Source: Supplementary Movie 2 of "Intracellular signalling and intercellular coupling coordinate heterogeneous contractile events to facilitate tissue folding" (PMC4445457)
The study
The authors film living Drosophila embryos at gastrulation, when cells of the ventral furrow constrict their apical surfaces and fold inwards. They detect contractile events ("pulses", transient rises in apical myosin) in single cells, measure the accompanying change in cell area, and ask how pulses are organised in time and between neighbours.

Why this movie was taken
It is the Twist-depleted counterpart of a wild-type movie. The embryo was injected with double-stranded RNA against the transcription factor Twist (twi-RNAi) 2.5-3.5 h before gastrulation and mounted ventral side up. Magenta is the membrane marker Gap43::mCherry (cell outlines); green is myosin II (Sqh::GFP), used as a proxy for force. Confocal, single panel. The printed clock runs from 00:00 to 13:20, read as min:s, about 8 s per frame. Scale bar length is not stated. Some cells carry a pale overlay; its meaning is not given in the available text, but it may mark detected pulses.

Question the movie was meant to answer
When Twist is reduced, how do apical myosin and apical cell area behave over time in individual cells and their neighbours?

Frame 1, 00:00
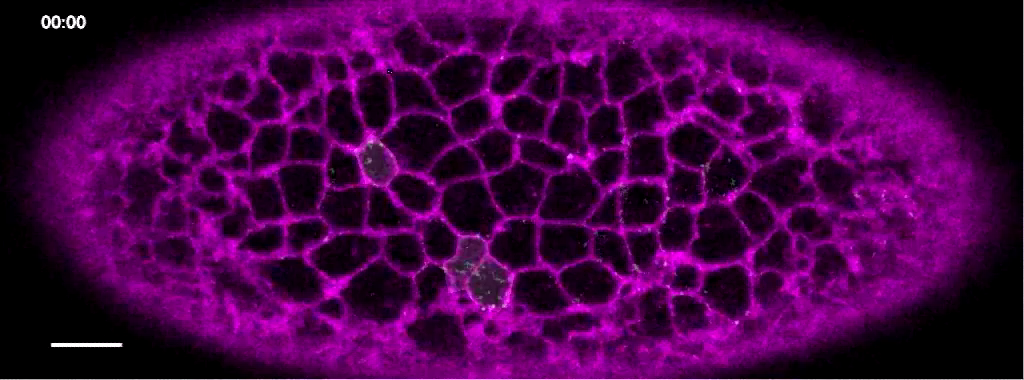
The ventral epithelium of this embryo is a sheet of prospective mesoderm cells joined at their apical edges, with Gap43 marking each outline. In wild-type gastrulae, Twist and Snail switch on apical contractility. Fog and T48 signalling, downstream of Twist, recruits RhoGEF2 and activates Rho1 at the apex, so myosin II assembles on the medial actin meshwork in pulses. Myosin persists between pulses and holds each cell at its smaller area, like a ratchet; adherens junctions pass the tension on, and the sheet folds inward. Earlier work suggests that Twist loss leaves pulsing but weakens this ratchet. The movie tests whether constriction here lasts, and how neighbours respond.

At the start, the tissue has not folded: cells remain at the surface across the ventral midline, with no furrow. Apical areas are already very uneven, with small cells wedged among wide ones, so some cells have probably begun contracting while softer neighbours were stretched, although one frame cannot show this. Myosin is sparse, in scattered apical specks and near some junctions, with no continuous network linking cells. Three cells carry the overlay, two of them adjacent; if it marks pulses, activity is confined to a few cells.

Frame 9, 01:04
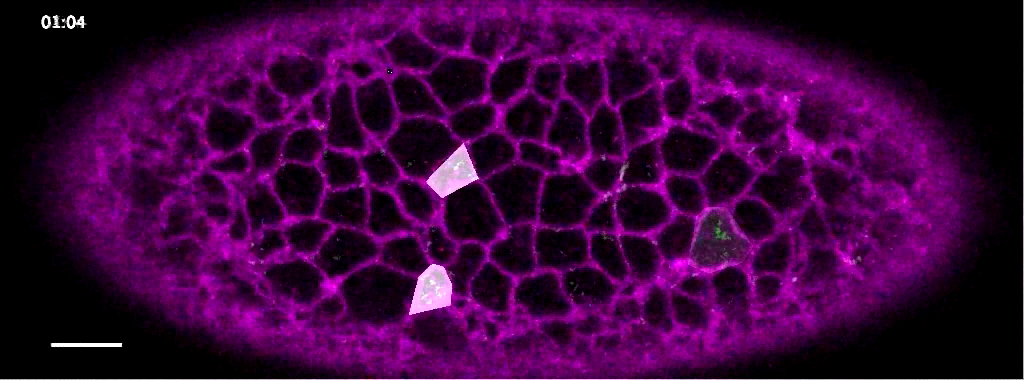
Individual cells are switching apical contractility on and off, and the active site keeps moving through the sheet. All three initially marked cells lose their marking within about 30 s, and myosin in them falls back to sparse specks. Other cells take over: one is marked from 00:08 to 00:40, and a larger cell nearby from 00:32, gathering myosin into a medial cluster that persists at 01:04. Two more acquire marking and myosin patches by 00:56. Because marking largely tracks these transient clusters, it probably does denote detected pulses; the stronger fill may denote another pulse class.

Probably local Rho1 activity assembles each actomyosin cluster, which then disassembles. The larger pulsing cell hardly narrows, so its force may be poorly coupled to junctions or resisted by neighbours. One unmarked small cell, however, stays narrower after a brief myosin focus, so some shrinkage can last at least tens of seconds. Wide cells persist alongside, no supracellular myosin network forms, and no furrow appears.

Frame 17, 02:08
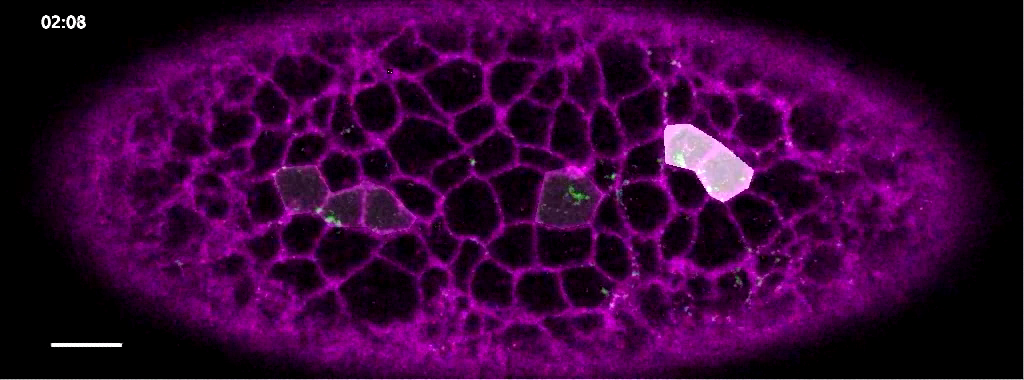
Contractile pulses are now spreading among neighbours, and they differ in how much constriction they leave. The large cell that was pulsing at 01:04 loses its medial myosin by 01:12 and returns to its starting width. A new myosin cluster forms in a mid-sheet cell from 01:44 and grows denser by 02:08, with little narrowing. A small cell marked from 01:20 shrinks to a thin sliver by about 01:52, then is already reopening at 02:08, to roughly three-quarters of its earlier area, so a strong squeeze can still be lost. One of the strongly filled cells from 00:56 differs: it loses about a fifth of its area and stays that small when its marking ends at 02:08. Some apices therefore do hold a gain.

Pulses also cluster. Several adjacent cells take turns from 01:36, with myosin near their shared edges, and a cell marked at 01:52 is joined by its neighbour at 02:08. Tension across junctions may trigger a neighbour, though shared timing of Rho1 activity, or chance, could do the same. Without persistent myosin to link cells, the sheet neither constricts collectively nor folds.

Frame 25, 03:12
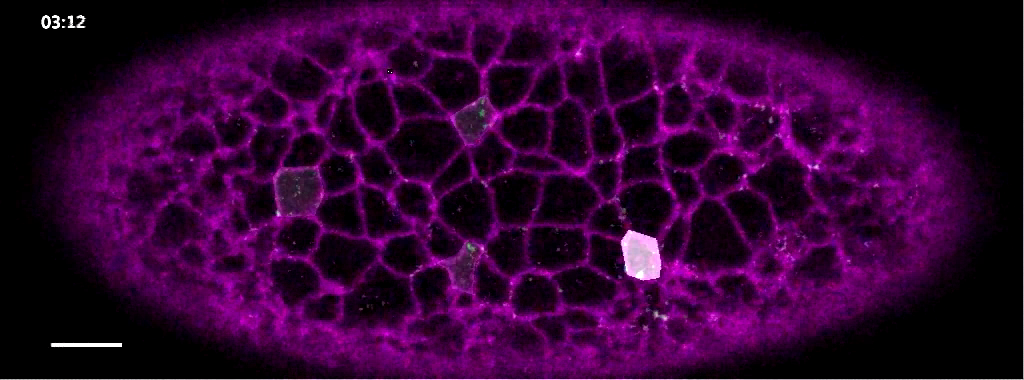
Pulsing rises and then falls across the sheet, and pulses separate into those that are lost and a few that are kept. About nine cells are marked at 02:32, against four at 03:12, when myosin is back to sparse specks almost everywhere. The mid-sheet cell with the dense cluster at 02:08 disperses it by about 02:32 and ends as wide as it began. A large neighbouring cell assembles medial myosin from 02:16 and loses it by 03:04, again without lasting narrowing, and the small cell squeezed to a sliver earlier is fully open again by about 02:32. A strongly filled cell, marked until 02:56, does the opposite: it shrinks by about a quarter and keeps that smaller apex after its myosin thins. Most apices probably disassemble myosin before the constriction is stabilised, while a minority still catch it.

Cells can also fire again: one is marked until 02:32, pauses, and is marked once more by 03:04, so the pulse machinery resets within tens of seconds. In the upper sheet, one of two adjacent pulsing cells appears to lose area, and by 03:04 a cell beside them becomes active. That sequence fits tension or shared signalling between neighbours, but chance remains possible. No linked myosin network or furrow forms.

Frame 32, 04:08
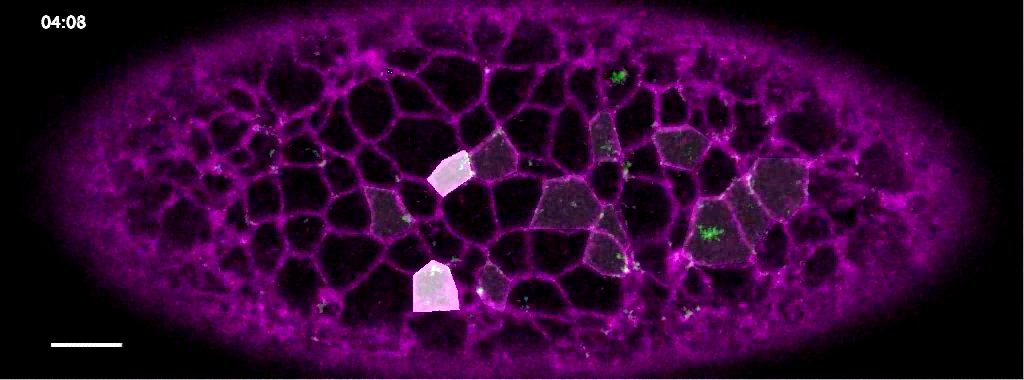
A second round of pulsing is rising across the sheet: four cells were marked at 03:12, and roughly a dozen are at 04:08. Activity recruits beside active cells. A pair toward one end of the sheet is marked by 03:44 and an adjoining cell by 04:08, while near the midline a cell marked at 04:00 is followed within 8 s by its neighbour. Tension or shared Rho1 activation could explain this, though adjacency by chance becomes likelier as more cells fire.

Pulse outcomes still differ. The large cell of that pair keeps dense medial myosin from 03:52 yet barely narrows, while its partner's cluster disperses. A small cell with myosin concentrated at its edge from 03:28 appears to shrink modestly, perhaps because force there is better coupled to junctions.

One cell near the sheet's margin holds dense myosin unmarked from 03:52, so the overlay probably misses some pulses. Clusters remain isolated, and no furrow forms.

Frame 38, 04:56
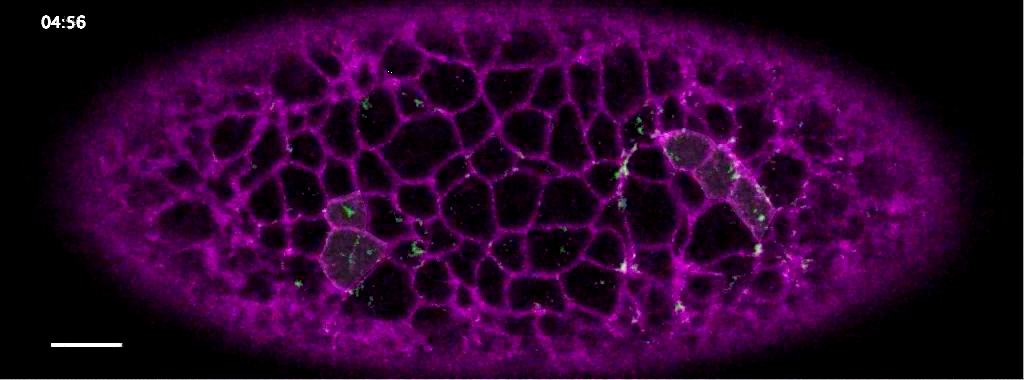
Fewer cells are now pulsing, down from roughly a dozen to five, but activity persists in groups of neighbours. In one group, a cell with myosin near a junction spreads it medially, the adjoining cell is marked by 04:32 and the larger cell beside them by 04:48; the first is unmarked by 04:56. This relay fits mechanical or Rho1-based coupling, though timing alone cannot separate the two from chance. A small cell next to this group builds a dense unmarked cluster, again suggesting missed pulses.

The large cell that was dense with myosin at 04:08 disperses it by about 04:32 and stays wide, though about a sixth smaller than at 03:36. More telling is the small strongly filled cell that pulsed at the start of the movie: a second pulse, marked 04:08-04:40, takes a further sixth off its area, and it is still smaller at 04:56. Constriction in this cell therefore builds in steps, as a working ratchet would.

The middle neighbour of the large cell is marked again at 04:40 in a row of adjacent cells that becomes narrow and elongated by 04:56. Nearby, myosin lines several successive junctions, probably a short tension-bearing link, and no furrow forms.

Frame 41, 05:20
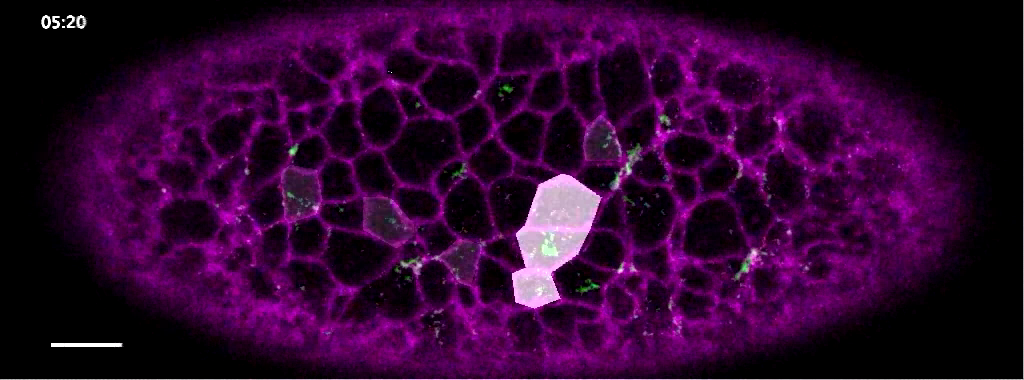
Pulsing has moved to new cells, and a run of three touching cells near the midline now fires in sequence. The first is marked at 05:04; its neighbour gathers scattered specks into a dense medial cluster by 05:20, and the large cell beyond is then marked too, although it holds only sparse myosin. The neighbour's specks predate the first marking, so simple triggering is not shown; tension or shared Rho1 activity could still promote its growth. An adjacent unmarked cell builds myosin over the same seconds.

The first cell shrinks by about a third between 04:56 and 05:20, one of the largest single-pulse constrictions so far, while its dense neighbour loses only about a tenth. Myosin amount alone therefore predicts constriction poorly. Elsewhere, pulses end by 05:12 in the pair noted earlier, and its larger member remains wide. The elongated row loses its marking, and at least one of its cells is open again, so constriction there was probably not held.

The short junctional myosin band persists and thickens, suggesting longer-lived local tension than medial pulses, but it does not spread across the sheet, and no furrow forms.

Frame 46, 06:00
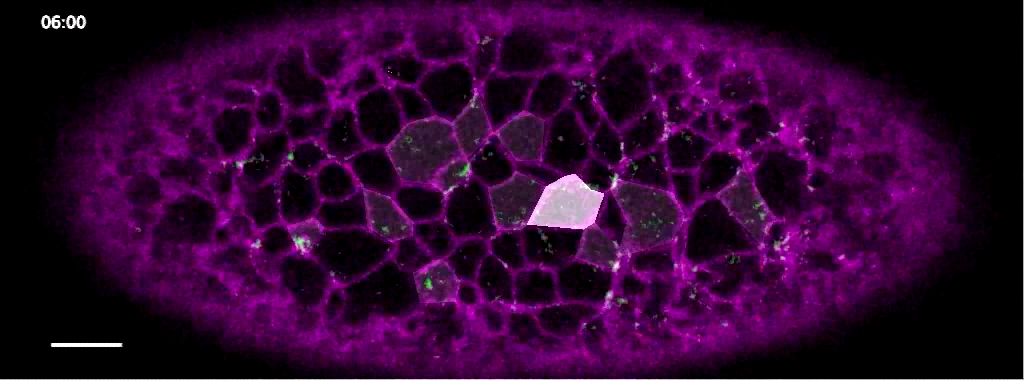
Pulsing is rising again, from seven marked cells at 05:20 to about a dozen at 06:00, and neighbouring cells keep different shares of what they gain. A large cell near the midline draws sparse specks into a medial cluster by 05:28, peaks around 05:36-05:44, then disperses it by 06:00 while staying wide. The dense cell in the earlier run of three likewise loses its cluster between 05:52 and 06:00 and remains open, so these apices probably lack a clutch that holds each pulse's gain. The first cell of that run is the exception: its marking ends by 05:36, yet it stays about a third smaller than before its pulse through 06:00. Retention is thus reduced, not abolished. Another small cell, toward an end of the sheet and marked after its neighbour, keeps dense myosin and looks compact.

Between the two large pulsing cells, an adjoining cell is marked by 05:52 and is modestly narrower, perhaps pulled as well as contracting.

The junctional band I described as longer-lived now breaks up, shrinking toward a focus at one cell vertex. That local link was therefore transient too, and no furrow forms.

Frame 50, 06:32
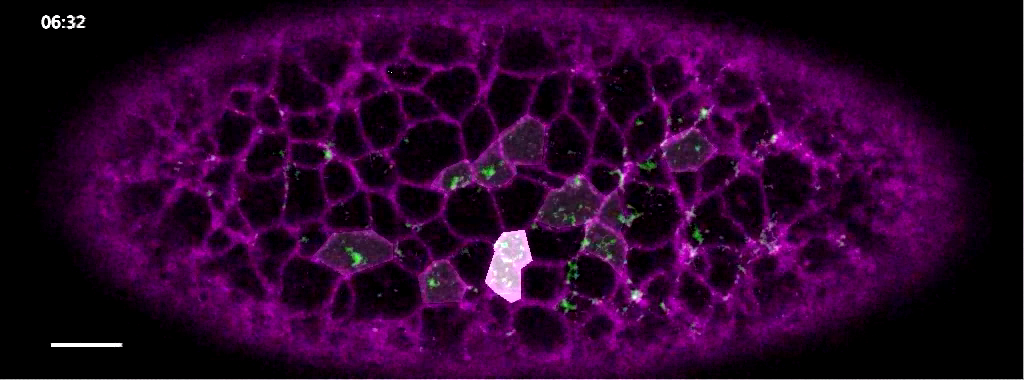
Pulsing stays about as frequent (a dozen cells marked at 06:00, eleven at 06:32), but the active cells change and myosin gathers into denser clusters. The small cell that was dense with myosin at 06:00 is joined by its neighbour, marked by 06:08 and dense by 06:16, while the large cell beside them goes quiet and stays wide. Farther along, another large cell is marked by 06:08, and its scattered specks condense into one medial focus by 06:32, with at most slight narrowing. Probably actomyosin flow draws small assemblies together there.

Near the midline, myosin spreads from a vertex into one cell's medial apex by 06:24, then appears across adjoining cells, some unmarked. Tension or shared Rho1 activity could coordinate this group. Its large, strongly filled member becomes pale-filled and modestly smaller at 06:32, so the fill probably classifies events rather than fixed cell types; whether that shrinkage holds is unknown. Clusters remain separate, and no furrow forms.

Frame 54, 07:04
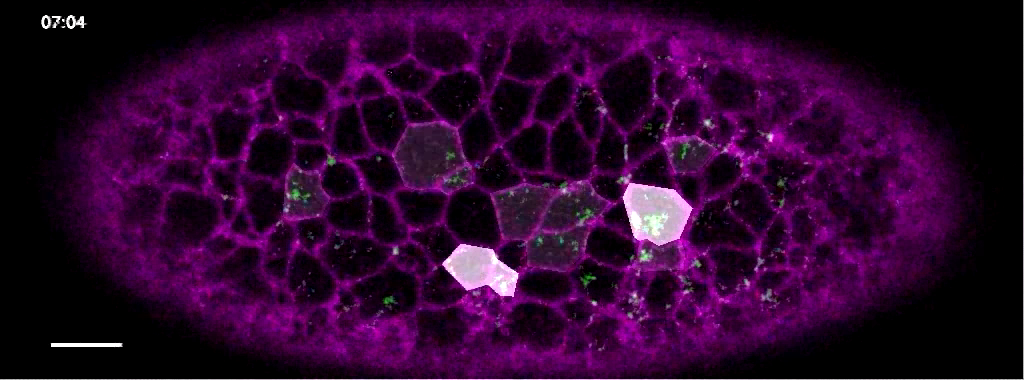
Pulses keep passing between neighbours at a steady rate, with about eleven cells marked at both times, and most still leave the apex wide. Myosin lies along the edge shared by a narrow marked cell and the large cell beside it at 06:32. The large cell is marked by 06:40, builds a dense medial cluster by 06:48 and keeps it through 07:04 without clearly narrowing. The cell bordering it is marked by 06:56, then forms its own focus. This order fits tension or shared Rho1 activity, but does not separate them.

The large midline cell that was modestly smaller at 06:32 condenses its specks by 06:48, draws them toward a junction, then loses most by 07:04. It is no smaller, so stronger assembly gave no further constriction. By contrast, the strongly filled pair below looks more compact, and its lower cell keeps myosin; whether that lasts is open. No furrow forms.

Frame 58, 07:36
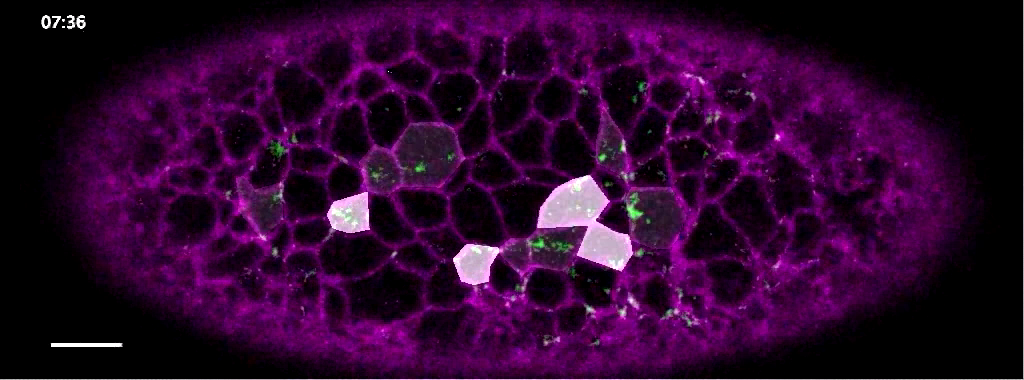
Cells are re-firing quickly while contraction in one apex apparently coincides with widening next door. The large cell with the dense cluster at 07:04 loses its medial myosin by 07:20, leaving a focus beside one junction. It is marked again by 07:28, and that focus grows through 07:36, yet the cell remains wide. Residual junctional myosin may seed the second pulse, although fresh Rho1 activation could rebuild it there.

Near the midline, a cell gathers scattered specks into a dense band by 07:28 and narrows modestly by 07:36. Three adjoining cells are then marked, and one strongly filled neighbour looks wider than before despite containing myosin. Stretch from its contracting neighbour could both widen it and promote its pulse, but shared signalling or chance also fits. The other strongly filled cell had lost its marking by 07:12, so it too has re-fired without lasting constriction.

About eleven cells are marked, clusters remain separate, and no furrow forms.

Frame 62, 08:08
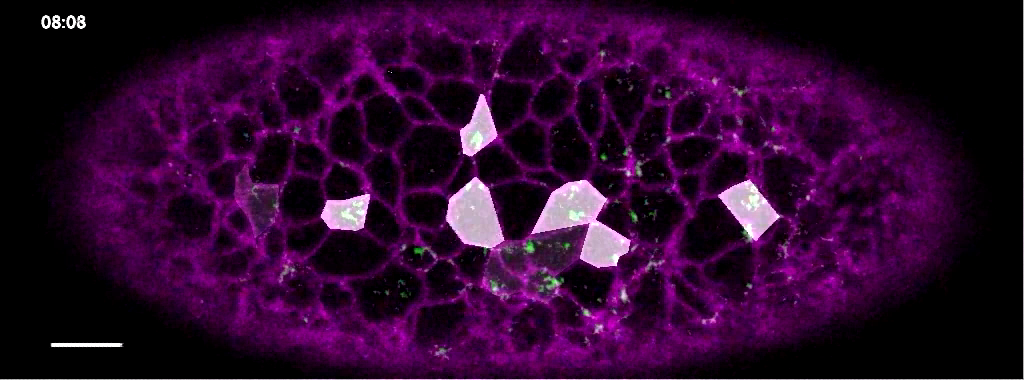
Pulses are spreading from one active cell into its neighbours while older pulses decay, and several strongly filled cells now keep real constriction. Near the midline, the cell with the dense band keeps it through about 07:52, then the myosin breaks into separate foci by 08:08. Two small cells bordering it are marked in turn, at 07:52 and 08:00, and the second builds a dense cluster by 08:08 and looks smaller. That order fits tension or shared Rho1 activity, though it cannot exclude chance.

The large cell that re-fired by 07:28 disperses its junctional focus by 08:08. It is still large, but about a fifth smaller than at 06:32, so its two pulses together left a partial loss. The strongly filled cell beside the midline group gathers myosin into medial foci and holds them, yet loses only about a tenth of its area, again suggesting force poorly converted into shrinkage. In contrast, a strongly filled cell marked by 07:52 condenses its specks into one focus and narrows by about a quarter, and another, marked since 07:20, keeps dense myosin and is about a third smaller.

About ten cells are marked; no furrow forms.

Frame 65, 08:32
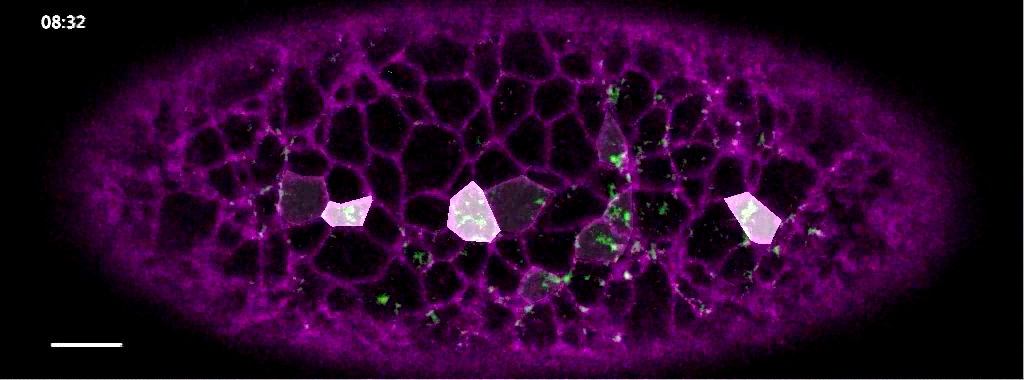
Pulsing is moving to a new group of adjoining cells near the midline while the previous group relaxes. The cell whose dense band broke up by 08:08 disperses its foci almost completely and remains open, so that pulse left no obvious lasting constriction. The small cell beside it is unmarked at 08:16, then appears to fire again by 08:24, building medial myosin by 08:32 without obvious further shrinkage. It was strongly filled before and pale-filled now, again suggesting that fill classifies events.

Another small cell and an elongated cell farther along are marked by 08:24, and myosin foci now line up across these neighbours. Tension or shared Rho1 activity could recruit them together, but whether the foci are mechanically joined is unknown.

A large strongly filled cell differs: its specks grow into a medial meshwork by 08:24 as it loses about 30% of its area, still small at 08:32. The strongly filled cell marked from 07:52 to 08:24 also remains about a fifth smaller once unmarked, so strongly filled events may be those whose constriction is kept. The large cell's neighbour, marked by 08:24 with little myosin, looks slightly wider, perhaps stretched. About nine cells are marked, and no furrow forms.

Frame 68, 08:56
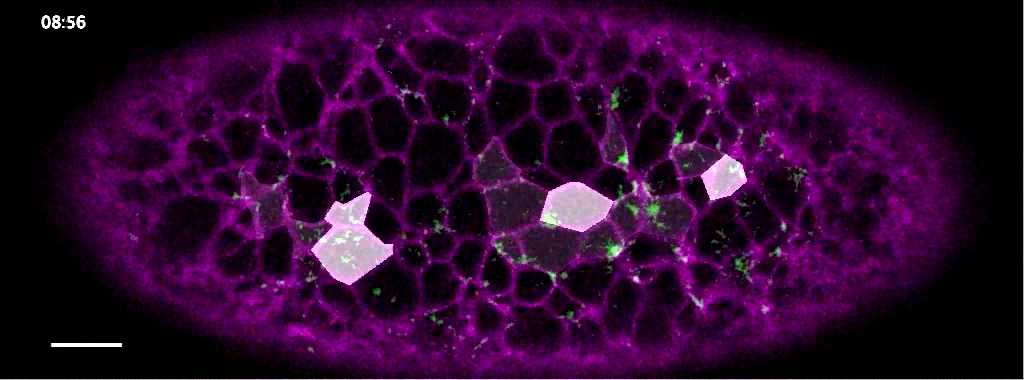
Pulsing is surging, from about nine marked cells to about fifteen, mainly through recruitment of cells touching active ones. Around the midline group, one neighbour builds foci by 08:40 and several adjoining cells are marked by 08:48. A large cell among them follows at 08:56, with myosin mostly along one edge; it looks wider than at 08:32, so neighbours may be stretching it. Tension or shared Rho1 activity fits, but with so many cells active, chance adjacency is also likelier.

Elsewhere, a large cell that is nearly free of medial myosin at 08:48 carries several foci by 08:56 without narrowing. Assembly can therefore be very fast, presumably by local activation, and it follows myosin building in two bordering cells.

The large cell that had narrowed by 08:24 loses most of its meshwork by 08:48, yet shows no clear re-expansion by 08:56. Some constriction may thus briefly outlast its myosin, though 8 s is too short to call it ratcheted. No furrow forms.

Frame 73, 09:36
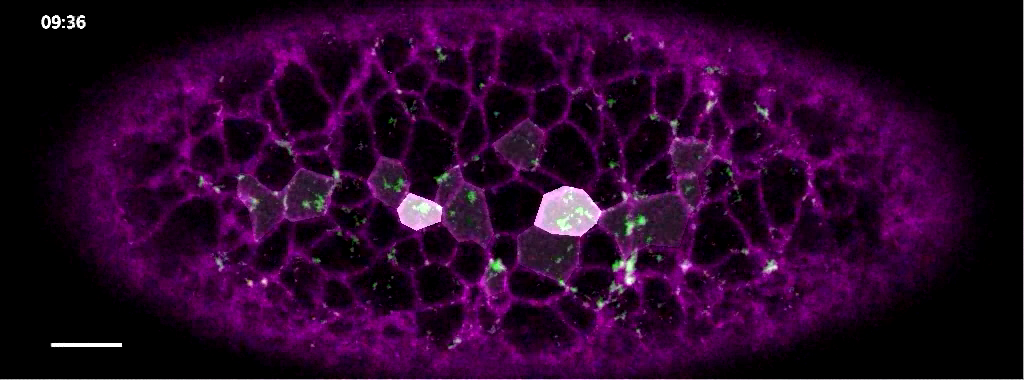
Pulses are again spreading outward from active cells, and some leave apices clearly smaller. A smaller cell between the two large, strongly filled cells is marked with myosin by 09:04. The cell on one side is marked at the same moment but builds clear foci only by 09:20, starting from the reduced area it kept after its earlier pulse; the cell on the other is marked by 09:20 and dense by 09:28. This staggered assembly fits tension or shared Rho1 activity, but doesn't prove triggering. The first cell loses about a fifth of its area while keeping its cluster.

The large cell away from the midline draws separate foci into one dense medial cluster by 09:20, probably through contractile actomyosin flow, and shrinks by about a third. It then loses most of that myosin between 09:28 and 09:36, so its gain is now without obvious support. The large midline cell shifts myosin from its edge to medial foci and loses only about a tenth of its area.

Beside that cell, myosin strengthens along several junctions by 09:28, perhaps another short tension-bearing link. About a dozen cells are marked, and no furrow forms.

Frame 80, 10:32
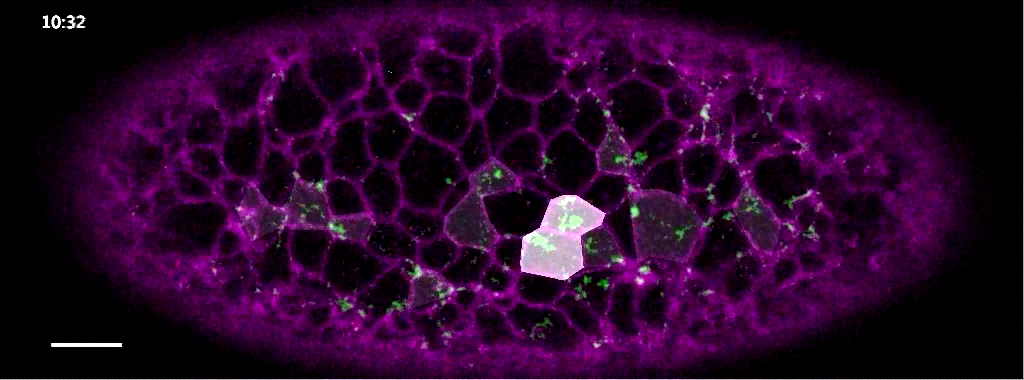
Pulsing dips to about seven marked cells at 09:52, then recovers to about a dozen by 10:32, led by two large touching cells that now pulse together. The upper one loses most of its medial myosin and its marking by 09:52, yet fires again by 10:00, and its new myosin later lies near the edge it shares with the cell below. That cell holds scattered medial foci at 10:08; both clusters are much denser by 10:16, and a third cell bordering the pair is marked with foci by 10:32. Tension across the shared junctions or common Rho1 activation could explain this group, though chance remains possible. The upper cell narrows by about a fifth, the lower hardly at all despite equally dense myosin.

Pulse outcomes diverge after myosin goes. The small, strongly filled cell nearby ends its pulse by 10:00 and stays about a fifth smaller through 10:32, so it keeps its gain. The large cell that had lost a third of its area by 09:36 reopens to roughly four-fifths of its former size, so it keeps only part. The junctional myosin that strengthened at 09:28 also shrinks to scattered foci by 10:08, so that link was transient too. No furrow forms.

